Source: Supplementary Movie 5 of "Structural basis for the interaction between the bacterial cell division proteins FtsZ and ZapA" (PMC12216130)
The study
FtsZ is a bacterial tubulin homolog that polymerises into protofilaments; ZapA is an FtsZ-associated protein that forms tetramers. The authors use cryo-electron microscopy and high-speed atomic force microscopy (HS-AFM) on purified Klebsiella pneumoniae proteins to study how the two interact.

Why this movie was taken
It follows ZapA and FtsZ protofilaments at the single-molecule level. No cells and no fluorescence: a vibrating tip scans proteins lying on mica in buffer at room temperature. The colour scale shows surface height, brighter being higher. The paper takes bright spots on FtsZ filaments to be ZapA, one spot corresponding to a tetramer. The related figure used FtsZ adsorbed first, then 0.6 μM ZapA added, with 1 mM GMPPNP; the movie caption does not state its own conditions, so these are likely but not certain. Single panel, 2 frames per second, clock printed from 0 to 12 s, played at 3× speed. Scale bar 50 nm. Thin horizontal streaks can be scanning noise.

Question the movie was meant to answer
How does ZapA behave on FtsZ protofilaments over time, at which sites is it seen, and for how long?

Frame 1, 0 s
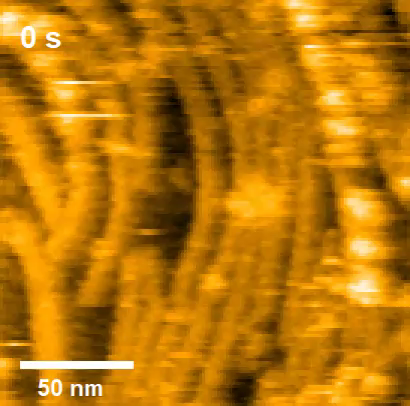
FtsZ polymerises head to tail into protofilaments, and in the cell these gather at midcell as the Z-ring that organises division. ZapA is known from other work to crosslink neighbouring protofilaments through its tetramer, helping to align and stabilise the ring. Here only the purified proteins lie on mica, probably with GMPPNP, a slowly hydrolysed GTP analogue that would keep FtsZ polymerised. That leaves a fairly stable track on which to ask where ZapA sits and how long each tetramer stays.

At the start FtsZ is already assembled. Gently curved filaments run roughly parallel across the field, some packed side by side, and on the left several converge into a thicker strand. This fork could be protofilaments associating laterally or simply crossing; height alone cannot say which.

ZapA is unevenly distributed. The tallest spots, read as tetramers, line up along one filament track on the right, where three in a row lie about 18 nm apart, roughly four FtsZ subunits at the known repeat of about 4.4 nm. Most central filaments carry few such spots. This clustering might reflect cooperative binding or a locally favourable filament arrangement, but one frame cannot separate these, nor tell bound ZapA from molecules about to leave.

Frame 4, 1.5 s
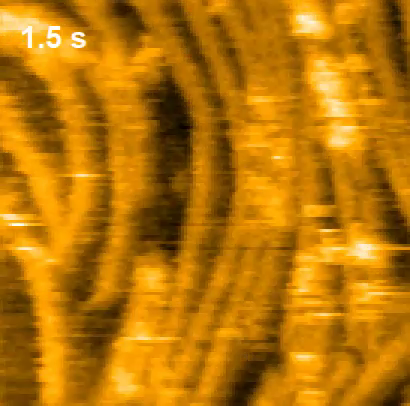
ZapA is exchanging on a much more stable FtsZ scaffold. The curved protofilaments and the left-hand fork keep their overall arrangement, whereas the row of three ZapA spots breaks up within 1.5 s. The uppermost signal shrinks to a thin streak by 0.5 s and its site is low by 1 s, so that tetramer probably left while the tip was crossing it. By 1.5 s one clear spot remains in that stretch, with weaker, streaky signal below it.

Farther up the same track, ZapA stays abundant but rearranges: the lower part is bare at 0.5 s and occupied again by 1 s. Departure and rebinding would explain this, but so would short hops along the filament, and the tip may dislodge some molecules.

Repeated occupancy of this track strengthens the case for a locally favoured site, while individual contacts appear brief, some lasting about a second or less. ZapA is not confined to it: at 0.5 s a compact spot of similar height stands on the fork's right arm, fading by 1 s and gone by 1.5 s, and another on a filament at the edge of the field. Fainter raised patches on the central filaments are too streaky to count as binding.

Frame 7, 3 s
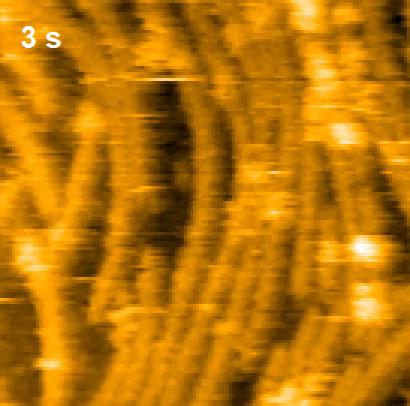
ZapA keeps returning to the same right-hand stretches of FtsZ, with contacts of different lengths. The one clear tetramer left in the former row of three stays visible, though weaker at 2.5 s, so this site is occupied for most of the interval, by one molecule or by rapid replacements. A second tetramer-sized spot becomes distinct just below it at 2.5 s and persists at 3 s. Farther up the same track, the lower end empties at 2 s. A spot returns by 2.5 s and another lies slightly lower at 3 s, consistent with a short hop or with exchange.

FtsZ is less static than I first described. One arm of the left-hand fork, continuous at 2 s, has a gap by 2.5 s. Its free end then leans toward the neighbouring filament, while the upper piece shifts the other way. A longitudinal subunit contact probably broke, perhaps helped by the tip; no ZapA spot clearly marks the break beforehand.

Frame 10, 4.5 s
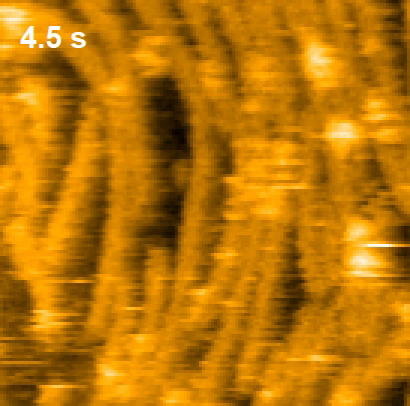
ZapA keeps revisiting the same right-hand FtsZ track, and its sites now differ clearly in how long they stay occupied. On the upper stretch one tetramer-sized signal remains through all four scans, about 1.5 s, though half-second sampling cannot exclude rapid replacement. Just below it, the site empties at 3.5 s, a spot appears slightly higher at 4 s, and the original position is filled again at 4.5 s. In the former row of three, the tall signal flattens to weak patches, then two spots reappear closer together, about 15 nm apart. The lower neighbour seen at 3 s is replaced at 3.5 s by a signal about 9 nm farther down, which remains at 4 s and is gone at 4.5 s. Short hops or exchange fit all of these. A compact spot on a central filament, present only at 4 s, suggests ZapA also samples other filaments briefly.

FtsZ loses another connection: the left fork's stem, continuous at 4 s, has a gap at 4.5 s. The strand probably broke or partly detached, possibly pushed by the tip. A bare gap also opens from 4 s between the central filaments and the ZapA-rich track, where a protofilament has probably shifted or come away.

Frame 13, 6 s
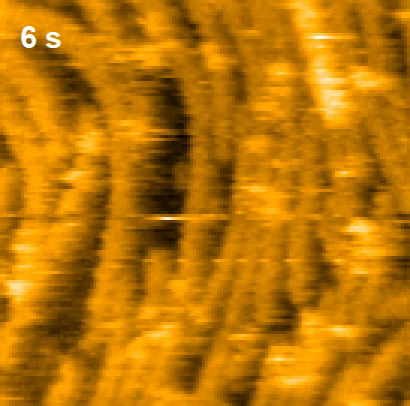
ZapA now fills in the upper right-hand stretch of FtsZ. Two separated tetramer-sized signals at 4.5 s become a longer, interrupted series along the track at 5 s, then a nearly continuous raised row at 5.5 s that remains at 6 s. New tetramers probably bound beside occupied sites, which would suit cooperative binding, but a locally favourable FtsZ arrangement could do the same. The row's lowest site, occupied through 5.5 s, is empty at 6 s, so exchange continues at its edge. In the former row of three, the signals weaken and smear, with only one clear spot left at 6 s. A patch on a central filament at 5.5 s is gone by 6 s, possibly a brief ZapA visit.

The break in the left fork's stem lasts. At 5 and 5.5 s its upper part can be traced again, but it is ragged, already displaced, and stops short of a stump at its old foot. By 6 s it has swung away from its right-hand neighbour, its lower portion now roughly 20 nm from where it ran at 4 s. A strand cut at its foot and only loosely held on the mica would move like this, perhaps pushed by the tip.

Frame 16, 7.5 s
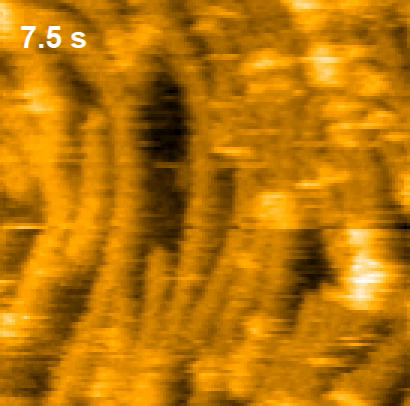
ZapA builds up strongly in the former row of three. That lower row recovers from weak patches to two distinct tetramer-sized signals at 6.5 s, then becomes a tall, nearly continuous row at 7 s that persists at 7.5 s. Several tetramers probably bound close together. The upper row fluctuates: it weakens at 6.5 s, while raised patches appear on the filament beside it, fills again at 7 s, and at 7.5 s shows one clear spot and scattered patches. That last loss is uncertain, because FtsZ in the same strip also blurs and the scan jumps partway down. Exchange with solution would explain these changes, transfer between stretches is possible, and the tip may have disturbed the upper row.

FtsZ rearranges beside the filling row. The bare gap on the side facing the central filaments more than doubles in area between 6.5 and 7.5 s, so a protofilament bordering the ZapA track has probably been displaced or lost. The two changes coincide, but nothing shows that one caused the other. The left fork's loose arm, blurred by a raised patch at 6.5 s, shifts its upper end toward its right-hand neighbour and lies beside it at 7.5 s. A short rod in the central gap at 6.5 s, perhaps a mobile FtsZ fragment, is gone by 7.5 s.

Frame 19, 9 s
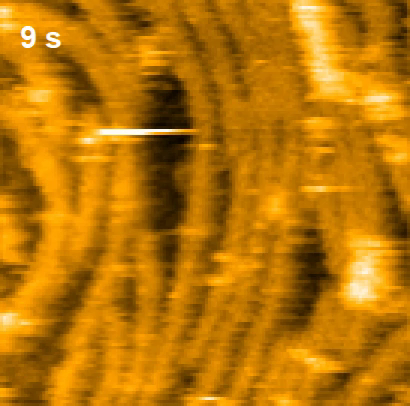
ZapA now occupies both favoured FtsZ stretches at once, so the filling of one does not depend on emptying the other; transfer between them, raised in my last note, looks less likely than exchange with solution. The upper right-hand stretch, patchy at 7.5 s, carries a tall row again at 8 s. That row then extends down the track by 8.5 s, and by 9 s it reaches toward a separate spot beside its lower end, on the neighbouring filament. Binding next to occupied sites would suit cooperativity, but locally favourable FtsZ still explains it too. The lower row stays tall throughout, about 2 s since it filled, but its ends turn over: it contracts to one broad signal at 8 s, lengthens upward again at 8.5 s, and is shorter by 9 s. A spot on a central filament lasts from 7.5 to 8.5 s and then weakens, so ZapA can linger outside the right-hand track.

FtsZ keeps its overall layout, and the gap beside the lower row stays open even when that row is short. One protofilament's free end, below the central gap, lies against its left neighbour at 9 s, perhaps a new lateral contact or tip displacement.

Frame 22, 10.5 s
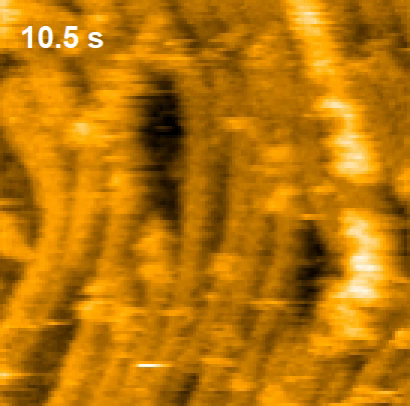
ZapA now nearly covers the right-hand FtsZ track, filling most of the stretch between the two favoured rows. Through 10 s that stretch held only faint patches, while the upper row resolved into a few tetramer-sized spots ending in one clear spot. By 10.5 s a tall segment continues down from that end, and the lower row, compact at 10 s, has lengthened both upward and downward, leaving a short gap. Several tetramers therefore probably bound within about half a second, mostly beside occupied sites. This favours cooperative binding somewhat, though a favourable FtsZ arrangement along the whole track remains possible.

Turnover differs along the track: the separate spot beside the upper row is gone by 9.5 s, whereas the lower row's core has stayed occupied since 7 s, by the same molecules or rapid replacements. Among the central filaments, a lower patch at the bottom of the central gap lasts from 9.5 to 10.5 s; it could be ZapA or a loose FtsZ end. FtsZ's overall layout holds.

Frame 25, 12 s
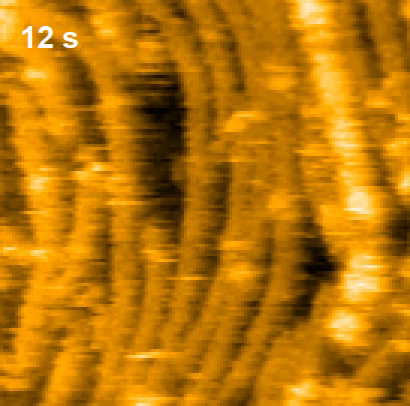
ZapA completes its coverage of the right-hand FtsZ track, then loses part of it. The segment added at 10.5 s thins at 11 s and the lower row loses its tail, yet by 11.5 s one nearly continuous raised row joins both favoured stretches. By 12 s a gap has opened inside the lower row, leaving a spot above it and a tetramer-sized or broader signal below, while another spot reappears where the tail had been. Tetramers probably bind beside occupied sites yet still leave within about half a second. Cooperative binding fits, but so does a locally favourable FtsZ arrangement. The lower row's core has been occupied for about 5 s, by the same molecules or replacements.

On the left, the FtsZ strands swing toward their right-hand neighbours between 11.5 and 12 s, narrowing the space between them, through loose attachment or tip contact. Central protofilaments look more separate at 12 s, perhaps only from sharper imaging. ZapA turns over much faster than this FtsZ scaffold rearranges.

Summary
FtsZ supplies a fairly durable scaffold of curved protofilaments, probably held polymerised by GMPPNP, and ZapA tetramers come and go on it within seconds or less. At 0 s three ZapA spots sit about 18 nm apart on the right-hand FtsZ track, and the row breaks up by 1.5 s. From 2 to 4.5 s tetramers revisit two stretches of this track. The upper stretch fills at 5–6 s and looks patchy at 7.5 s, though FtsZ there is blurred in that scan; the lower one fills at 7 s. Both are occupied at 9 s, and by 11.5 s a nearly continuous row joins them, before gaps reopen at 12 s. Exchange with solution probably explains most of this, though short hops are not excluded. FtsZ changes more slowly: one arm of the left fork breaks at 2.5 s, its stem breaks at 4.5 s and swings about 20 nm aside by 6 s, and a gap opens beside the ZapA-rich track from 4 s, perhaps all helped by the tip. Such reversible contacts could let ZapA align filaments in the Z-ring without freezing it, but this movie shows no crosslinking directly.

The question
The movie answers partly. ZapA behaves dynamically: it binds, leaves and returns, mainly along one right-hand FtsZ track (0, 3, 9 and 12 s), with occasional spots on the fork's arm (0.5 s), central filaments (4 s; 7.5–8.5 s) and the filament beside the track (8.5–9 s). Spots recur in the same stretches but not at strictly fixed positions. Many contacts last one or two scans, about 0.5–1 s. Others look longer: part of the upper stretch carries tall signal in essentially every scan, and the lower row's core stays occupied for about 5 s (7–12 s). These are occupancy times, because rapid replacement between half-second scans looks like one staying molecule. Single ZapA molecules on membrane-bound FtsZ bundles stayed about 0.9 s in earlier fluorescence work (PMC6917738), so replacement within these long occupancies is plausible. True residence times, single binding subunits and tip-induced departures remain unresolved.

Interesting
1. ZapA greatly favours one FtsZ track. The movie's caption speaks of one protofilament, but the track could be paired protofilaments or expose the right face. I am confident of the bias within this field, but not of its cause. Imaging the same FtsZ before and after adding ZapA, and comparing single with paired filaments, would test it.

2. ZapA often fills sites beside occupied ones (5–5.5 s; 10.5–11.5 s), yet sites at a row's edge or inside it can empty within about half a second (5.5–6 s; 11.5–12 s). This could mean weak cooperativity. I am moderately sure of the pattern and unsure of the mechanism; the larger loss at 7.5 s may be partly poor imaging. Kymographs compared with simulated independent binding, a ZapA concentration series and tetramer-defective mutants would test it; varying the tip force would check for dislodging.

3. A gap opens between the ZapA-rich track and the central filaments at 4 s, more than doubles between 6.5 and 7.5 s as the lower ZapA row fills, and persists at 12 s. ZapA may rearrange FtsZ as it accumulates, losing a neighbour may expose ZapA sites, or loose filaments may simply drift. The gap starts while ZapA there is sparse, and the upper stretch fills without one, so I am sure of the gap but its link to ZapA is a guess. Tracking filament spacing with and without ZapA would test it.

